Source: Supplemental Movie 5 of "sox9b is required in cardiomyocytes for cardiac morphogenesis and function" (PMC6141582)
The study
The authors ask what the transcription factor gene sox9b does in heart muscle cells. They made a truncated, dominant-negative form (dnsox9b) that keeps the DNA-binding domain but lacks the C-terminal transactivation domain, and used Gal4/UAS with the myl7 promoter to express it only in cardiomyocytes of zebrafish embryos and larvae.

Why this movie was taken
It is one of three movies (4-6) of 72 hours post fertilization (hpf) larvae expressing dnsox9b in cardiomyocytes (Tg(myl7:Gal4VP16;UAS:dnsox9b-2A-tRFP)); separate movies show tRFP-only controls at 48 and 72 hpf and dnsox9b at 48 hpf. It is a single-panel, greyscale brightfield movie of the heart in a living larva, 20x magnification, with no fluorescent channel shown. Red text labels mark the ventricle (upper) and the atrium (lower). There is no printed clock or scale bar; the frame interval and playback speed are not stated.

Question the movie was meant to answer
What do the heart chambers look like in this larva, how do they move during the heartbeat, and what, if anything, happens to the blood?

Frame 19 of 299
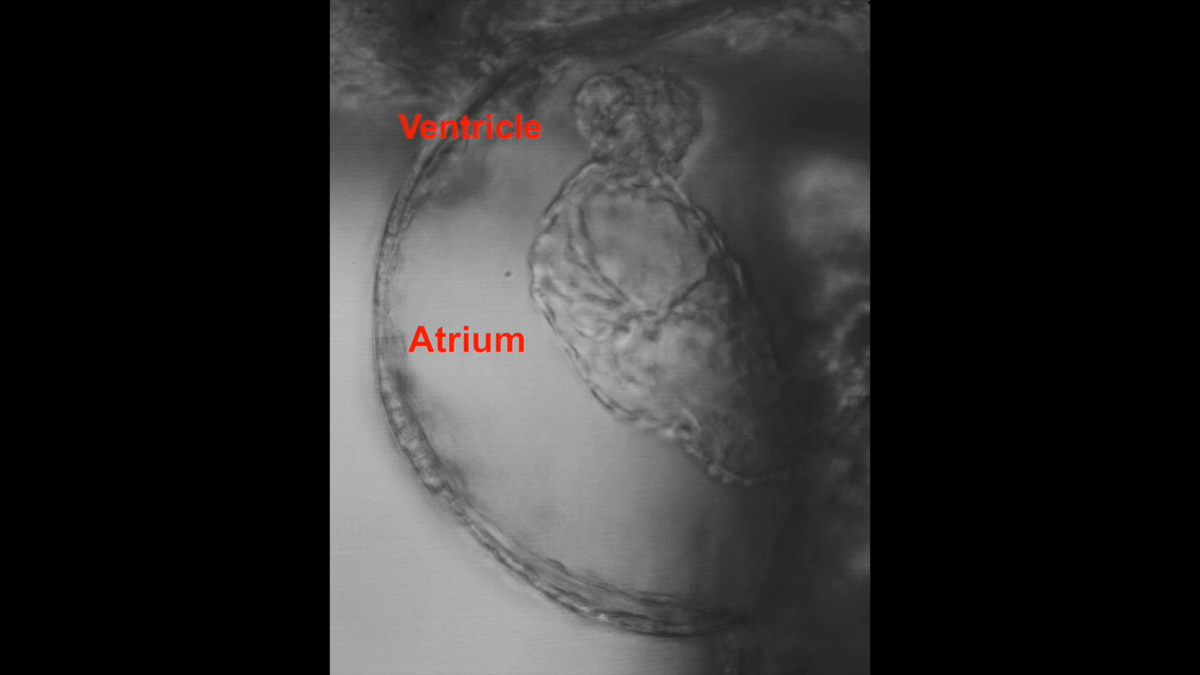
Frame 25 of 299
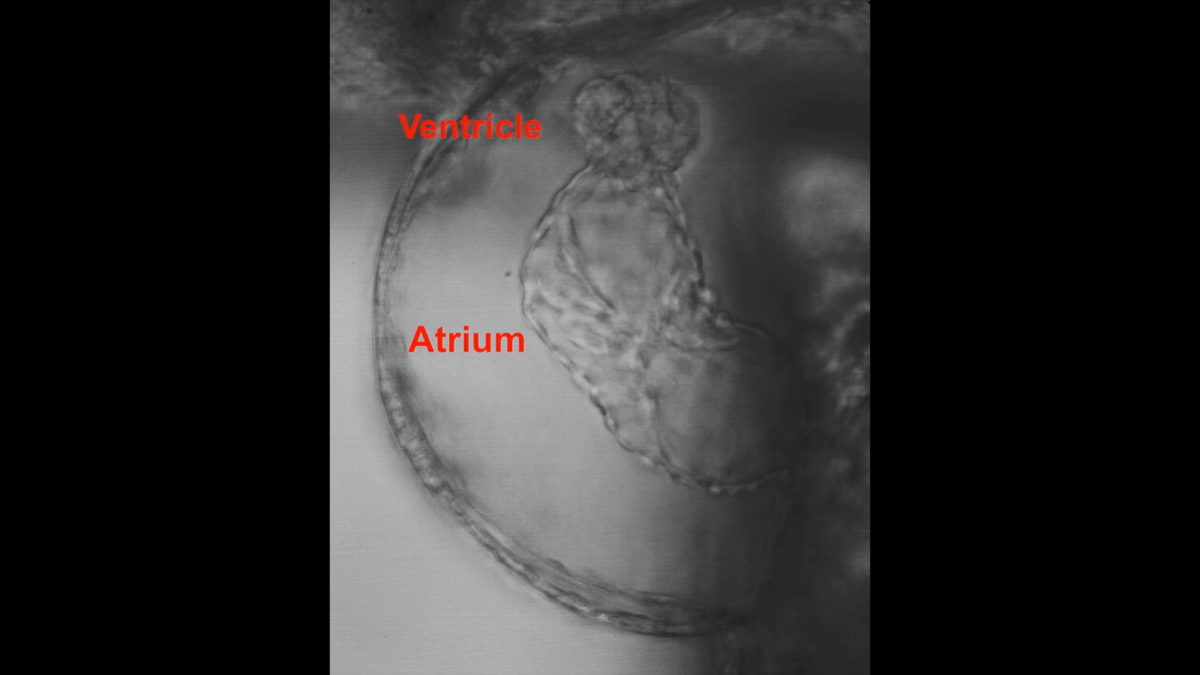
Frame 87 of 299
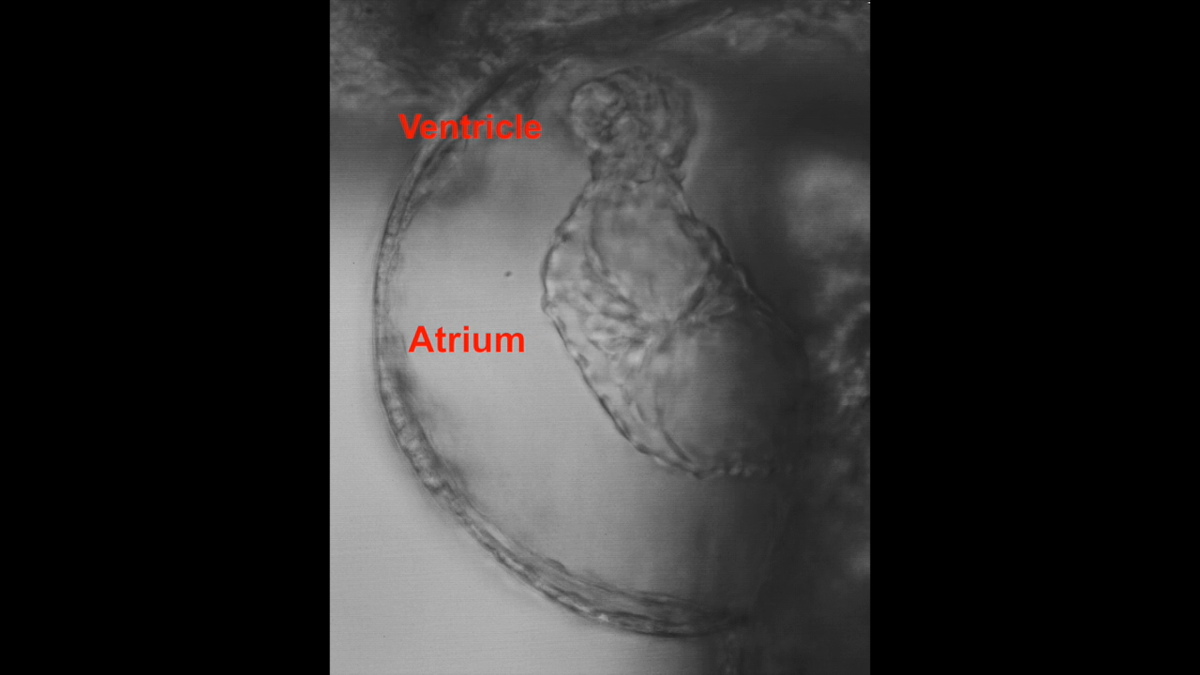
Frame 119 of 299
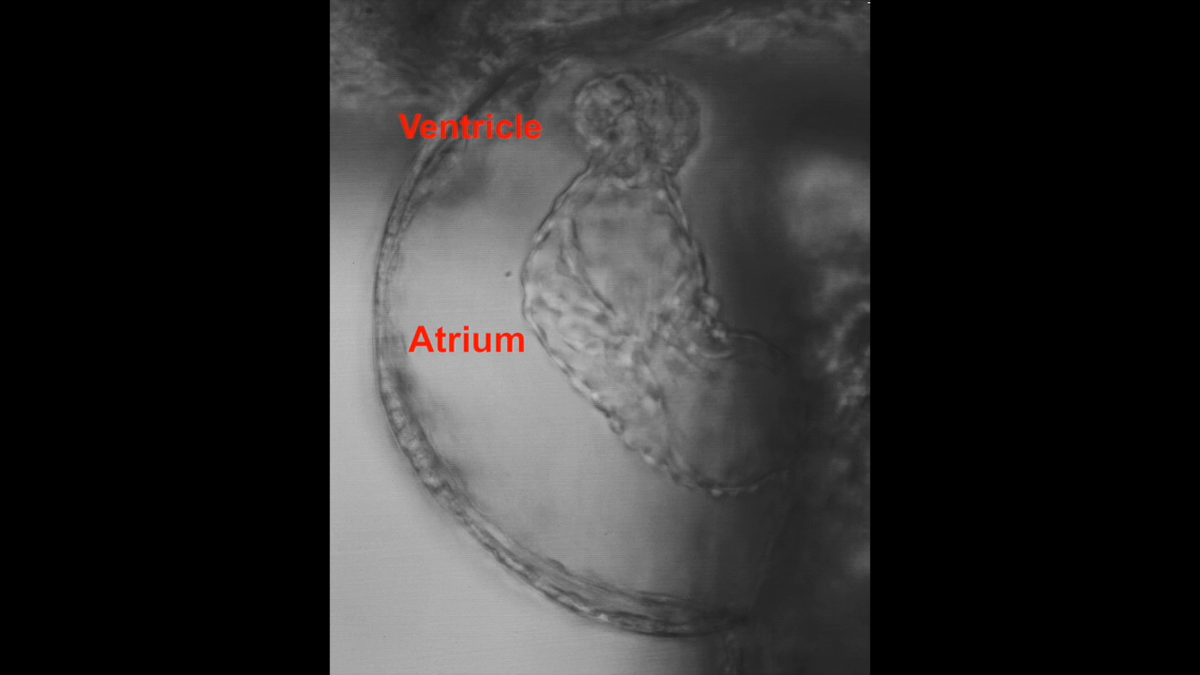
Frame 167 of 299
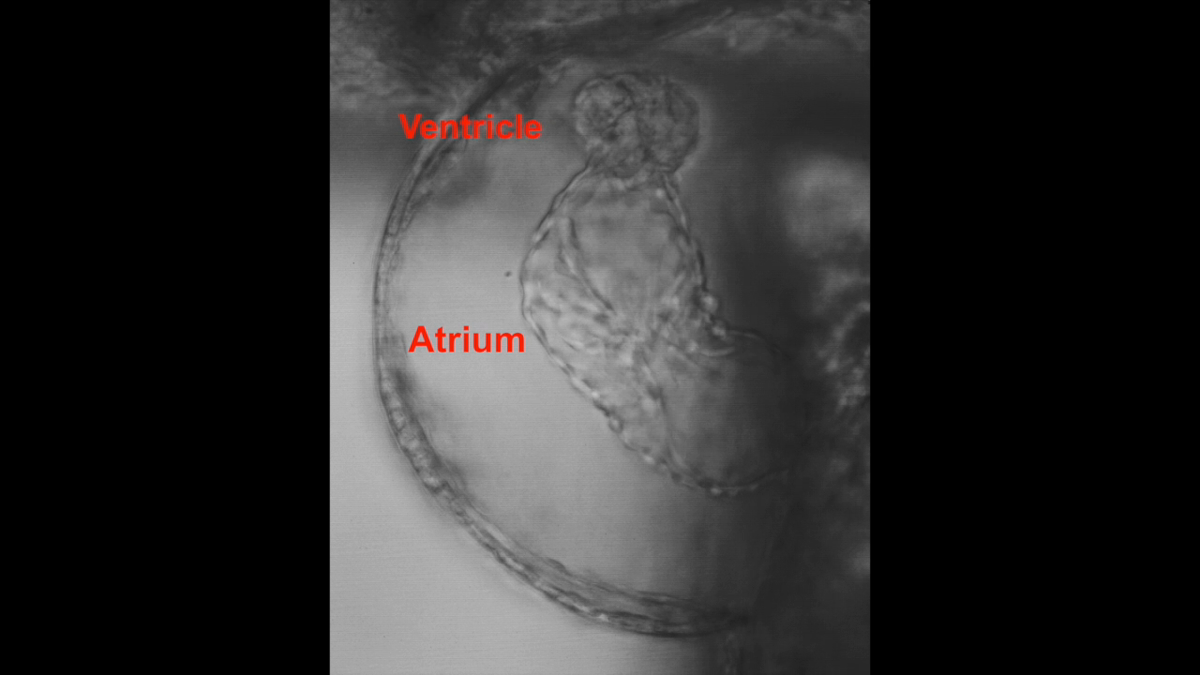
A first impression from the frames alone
Ventricular delay shortens after the dropped beat, then lengthens beat by beat, as in Wenckebach-type atrioventricular block. The notes treat the missed ventricular beat as isolated, but their timings suggest a pattern. The kymograph gives an atrial reference, the outermost position of the outer wall, near frames 7, 31, 55, 78, 102, 126, 150, 174, 197, 221, 245 and 268. Ventricular onsets in the notes are about 14, 38 and 62, then a miss, then 105, 130, 154, 179 and 203, with later contractions near 229, 253 and 277. The delay is about 7 frames before the miss, about 3 just after it, then about 4, 4, 5 and 6, and it seems back at 7 or more by the end. The ventricular pause (about 62 to 105) is also shorter than two atrial periods, another classic Wenckebach sign. Established knowledge: progressive delay followed by a dropped beat points to decremental conduction at the atrioventricular canal rather than random muscle failure. The atrial period does not visibly change. Cardiomyocyte dnSox9b may thus affect canal conduction as well as ventricular size. Timings are uncertain by one or two frames, and only one dropped beat was recorded.

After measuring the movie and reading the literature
Ventricle lags, skips a beat, then resets
In two of four zebrafish filmed with the gene sox9b blocked in heart muscle, and in neither of two controls, the ventricle skips beats (four skips recorded) in step with a delay behind the atrium that is reset by each skip and then grows, the pattern of a known kind of heart block.

What cannot be tested here comes first: there is no voltage or calcium signal, so electrical conduction is inferred from movement, and with drops in 2 of 4 dnsox9b movies and 0 of 2 controls (Fisher p = 0.4) the genotype cannot be shown to be the cause.

Slow conduction through the atrioventricular canal delays the ventricle in the embryonic zebrafish heart (established knowledge). If it is marginal, delay can grow with each beat until one impulse fails, then reset.

In the main movie the atrium beats every 23.8 frames without interruption. In the fourth cycle the ventricle follows the previous beat until the moment it should contract, about frame 84, and then does not: correlation falls from 0.98 to 0.64 within three frames. It moves passively and stays dilated to about frame 104.

A systolic band inside the motion-corrected ventricle starts 8.0, 8.6 and 9.2 frames after the atrial mark before the miss, then 3.7, 5.1, 5.9, 5.9, 5.8, 7.3, 7.7 and 7.8 after it. Displacement and correlation onsets give the same reset and climb. The pause, 41.8 frames, is shorter than two atrial periods. Against this, two of four onset measures are flat in the three beats before the miss, whole-ventricle lag shifts only one frame, and bulk vertical motion goes slightly the other way; I attribute the last two to atrial pull.

The main rival is mechanical: a fuller ventricle after the skip, with a cavity that shrinks over later beats, might show contraction earlier. But end of systole shifts with its start, leaving duration at 11-12 frames, as a sliding ventricular cycle would.

Another animal repeats it. In Movie 3 (dnsox9b, 48 hpf) the ventricle contracts twice per three atrial beats. In 3 of 3 groups the delay grows (6.9 to 8.4, 7.0 to 9.4, 7.0 to 9.3 frames), then a beat is missing, and the pause, about 61 frames, is below two atrial periods (about 63). The file is not a loop. A caution is that its atrial motion partly follows the three-beat rhythm. Controls show no drop, nor do Movies 4 and 6.

The paper reports slower rate, weak ventricles and a peristaltic-like wave, but no dropped beats in the passages, Figs 2 and 3 or the supplement. AV block is known in zebrafish, for example in popdc1 mutants: this is a new case of a known kind. Lower nkx2.5 and nkx2.7 offer an untested route. Calcium mapping over hundreds of beats in both genotypes would settle site and cause.

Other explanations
1) Preload or shape: after the skip the ventricle is fuller, and a visible cavity decays over later beats, so contraction may merely be seen earlier. FOR: slow decay fits. AGAINST: end of systole shifts equally at constant duration, main movie only. It does not explain the skip. About 15%; may contribute.
2) Electromechanical failure: the ventricle fires without contracting on the missed beat. AGAINST: does not predict the reset delay or short pause. Not excluded without calcium imaging. About 5%.
3) Mobitz II or random failure: predicts equal delay before and after; contradicted in the main movie. About 3%.
4) Artefact (looped file, atrial pull confounding tracking): no loop in the main movie; in Movie 3 static background is no more alike at lag 94 (1.87) than at lag 50 (1.86). About 2%.
Cause: general sickness of these hearts, anaesthesia or imaging stress instead of a specific sox9b role is fully open; whether these larvae were anaesthetised when filmed was not established.

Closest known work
Nearest opened besides the source: PMC10969970 (opened at passages), popdc1 mutant zebrafish: 2:1 AV block in adult isolated hearts, AV delay measured in larvae. Same: impaired AV conduction in zebrafish. Differs: gene, optical mapping, 2:1 block and no progressive delay in the passages read. PMC6141582 (source, opened at passages): same movies; no block described. Not opened, abstract openings only: PMC12785441 (drug-induced AV block at 3 dpf), PMC8558220 (AV canal resembles mammalian AV node), PMC2626283 (nkx2.5/nkx2.7 in heart morphogenesis), PMC11390567 (unchanged PR after block required for Mobitz II). What is left as new: Wenckebach-like timing, four drops in two of four dnsox9b animals. Six searches surfaced no paper linking sox9b to it, which is not proof of absence.

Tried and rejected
Affine area strain and outer-edge width: noisy, tracking lost at the missed beat. Whole-ventricle template lag: same direction, only about 1 frame. Bulk vertical crossing: slightly opposite direction, follows atrial pull. 50% and 75% correlation levels: little or no shift. Coarse self-similarity across movies does not measure slow delay drift; low minima in controls are inferred to reflect non-integer periods and blood texture, and peak picks in Movie 1 scatter by a few frames.

